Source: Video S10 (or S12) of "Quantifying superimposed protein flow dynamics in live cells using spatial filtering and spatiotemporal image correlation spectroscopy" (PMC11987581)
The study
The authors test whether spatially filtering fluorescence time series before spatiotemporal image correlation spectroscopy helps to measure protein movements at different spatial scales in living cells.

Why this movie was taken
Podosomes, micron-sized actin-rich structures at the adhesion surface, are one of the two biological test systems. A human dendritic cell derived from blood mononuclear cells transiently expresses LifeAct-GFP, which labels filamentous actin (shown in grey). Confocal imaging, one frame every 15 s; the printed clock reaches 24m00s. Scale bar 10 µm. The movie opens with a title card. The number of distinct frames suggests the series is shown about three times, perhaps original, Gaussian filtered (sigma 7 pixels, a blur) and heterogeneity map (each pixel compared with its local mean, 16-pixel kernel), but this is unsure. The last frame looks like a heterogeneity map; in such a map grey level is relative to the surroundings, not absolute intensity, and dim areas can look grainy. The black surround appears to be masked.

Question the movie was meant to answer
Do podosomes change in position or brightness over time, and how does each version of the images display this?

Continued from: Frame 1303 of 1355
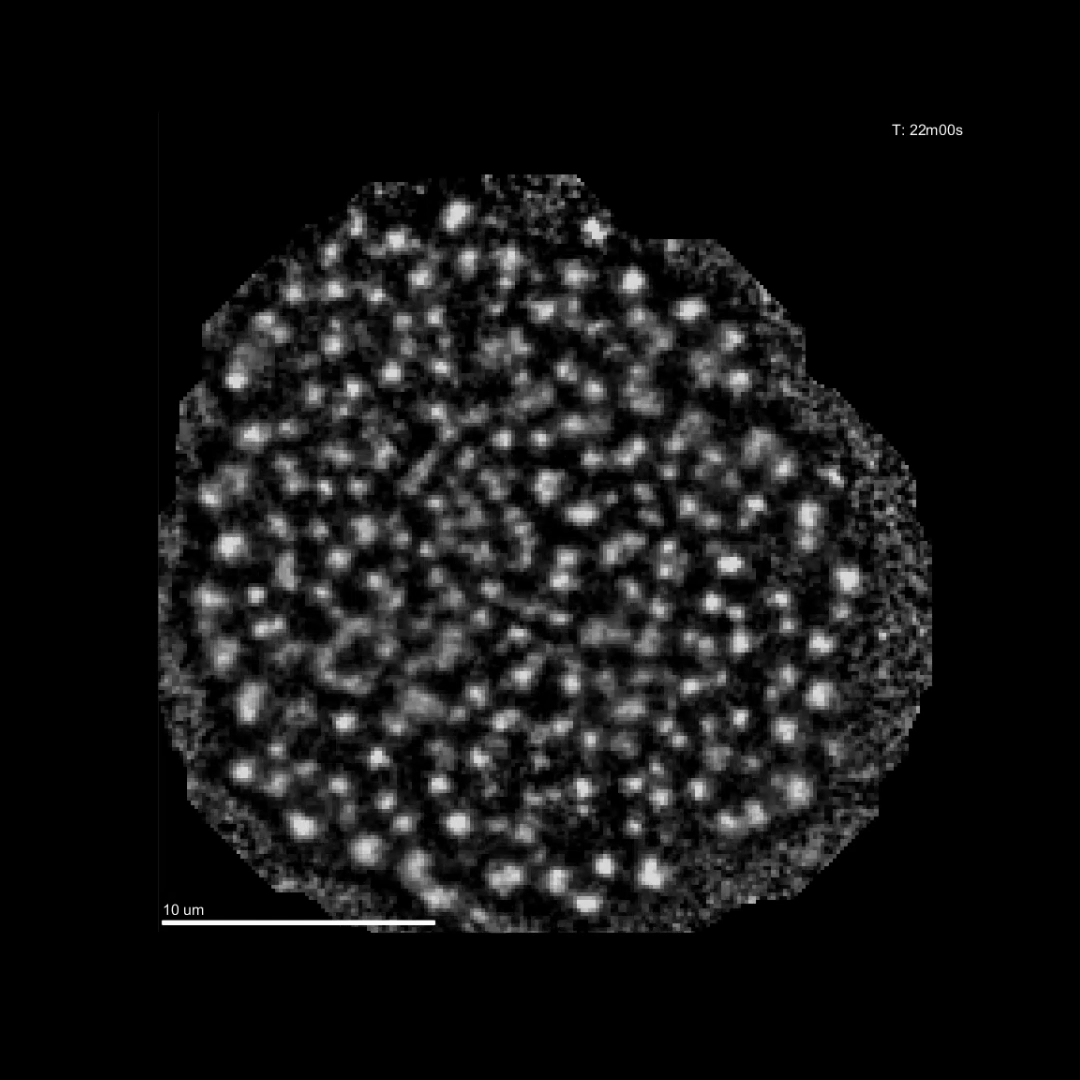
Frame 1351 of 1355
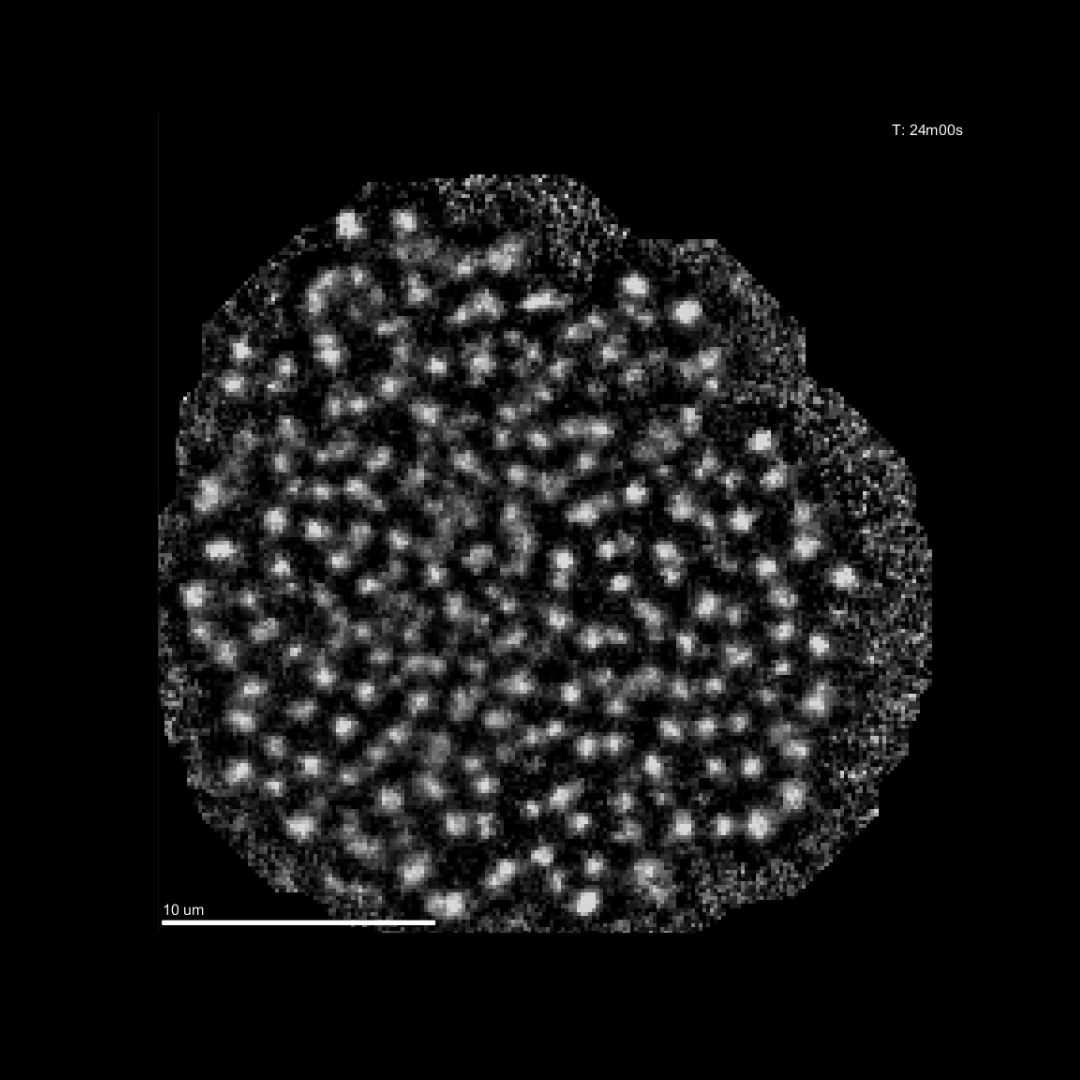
The dendritic cell ends the recording with its podosome field still about the same size, losing cores along one side of the upper flank while others hold their sites. One LifeAct-GFP core at the upper edge vanishes between 22:30 and 23:00, and grainy, core-poor lamella replaces it. The adjoining shoulder draws in slightly by 24:00. Local disassembly fits the abrupt loss, although contractile links could help pull in the shoulder. Two cores at that shoulder, one on the lateral border and one at the lower edge keep nearly the same positions, and so do many in the interior: over half of all cores can be followed through these two and a half minutes, usually shifting by about 0.2 µm.

Inside the field, the straight streak fades within about a minute, so it was probably a brief actin bundle or a chance alignment of cores. A curved one nearby persists for most of the interval. The opposite shoulder thins between 22:00 and 23:00 and partly refills by 24:00, with neighbouring cores there joined in an arc after 23:30, by partial merging or new actin between them.

Over 24 minutes, podosomes mostly appear and fade near where they stand, while the field's outline creeps by only 1 to 2 µm, out along the lower flank and in along one lateral border. Absolute actin changes cannot be read from this map.

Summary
The dendritic cell grips its substrate with a broad field of a few hundred podosomes, each an F-actin core reported by LifeAct-GFP. It keeps the field for 24 minutes while rebuilding it locally. The three versions show the same images in the same order; the heterogeneity-map clock (15 s per image) is used here, since the unfiltered clock runs a third short. About half the cores can be followed for two minutes and a third for four; a few persist throughout. Those followed typically shift about 0.3 µm in four minutes. One upper shoulder loses cores from about 5:00, is barest near 10:00, refills by 13:00, empties by 15:00 and refills by 16:30. The opposite shoulder thins around 8:00 to 11:00, near 13:15, near 19:30 and after 22:00, recovering between. Between 15:15 and 16:15 cores on one lateral border dim nearly in place and the border draws in by nearly 2 µm. The lower flank nearer the off-centre zone creeps out about 2 µm. The blurred series shows regional actin maxima splitting, fading and re-forming near the same places. Local assembly and loss probably dominate. From other work, polymerisation and myosin contraction drive podosome oscillations of five to eight minutes, coordinated over about 3 µm (PMC10202956); neither driver was observed here.

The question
Yes for both, with limits. Podosomes change brightness, appear and fade, mostly near where they stand; position changes are small and slow. The field's centre shifts by only about 1.5 µm, partly through a slow common drift of cores that could include stage movement. The original series (frames 94 to 391) keeps relative brightness and lets single cores be followed, but mixes them with haze. The Gaussian series (frames 442 to 739) removes single cores and shows regional redistribution, for example the paired maxima in frame 625; each image is rescaled to its own maximum, so brightness cannot be compared between them. The heterogeneity map (frames 781 to 1351) separates cores best and shows gain and loss at the borders, but not absolute brightness. Focus may still alter brightness, and replacement of a core at the same site within 15 s would be missed.

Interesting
1. Persistence varies widely: many cores are lost within two minutes, yet some, interior as well as at the rim, hold their sites for over 20. Rim cores are not longer-lived. Stable sites may keep their adhesion ring while the core is rebuilt. Confidence is fairly high for the persistence and low for the cause. Image vinculin or talin alongside actin, and photobleach or photoconvert actin.

2. The upper shoulders empty and refill repeatedly, partly together. This could reflect local cycles of contractility, actin supply or microtubule visits. Confidence is fairly high for the recurrence and low for periodicity, since few cycles were seen. Record longer, image a RhoA sensor or microtubule tips, and inhibit ROCK or myosin II.

3. The off-centre zone is rich in LifeAct-GFP yet has weak core contrast; its raised floor falls after about 10:00 but never disappears. Diffuse cortical actin, thicker cytoplasm or weaker cores could explain it. Confidence is fairly high that this is not a momentary focus error. Combine z-stacks and TIRF with a cytosolic volume marker, and compare phalloidin staining.

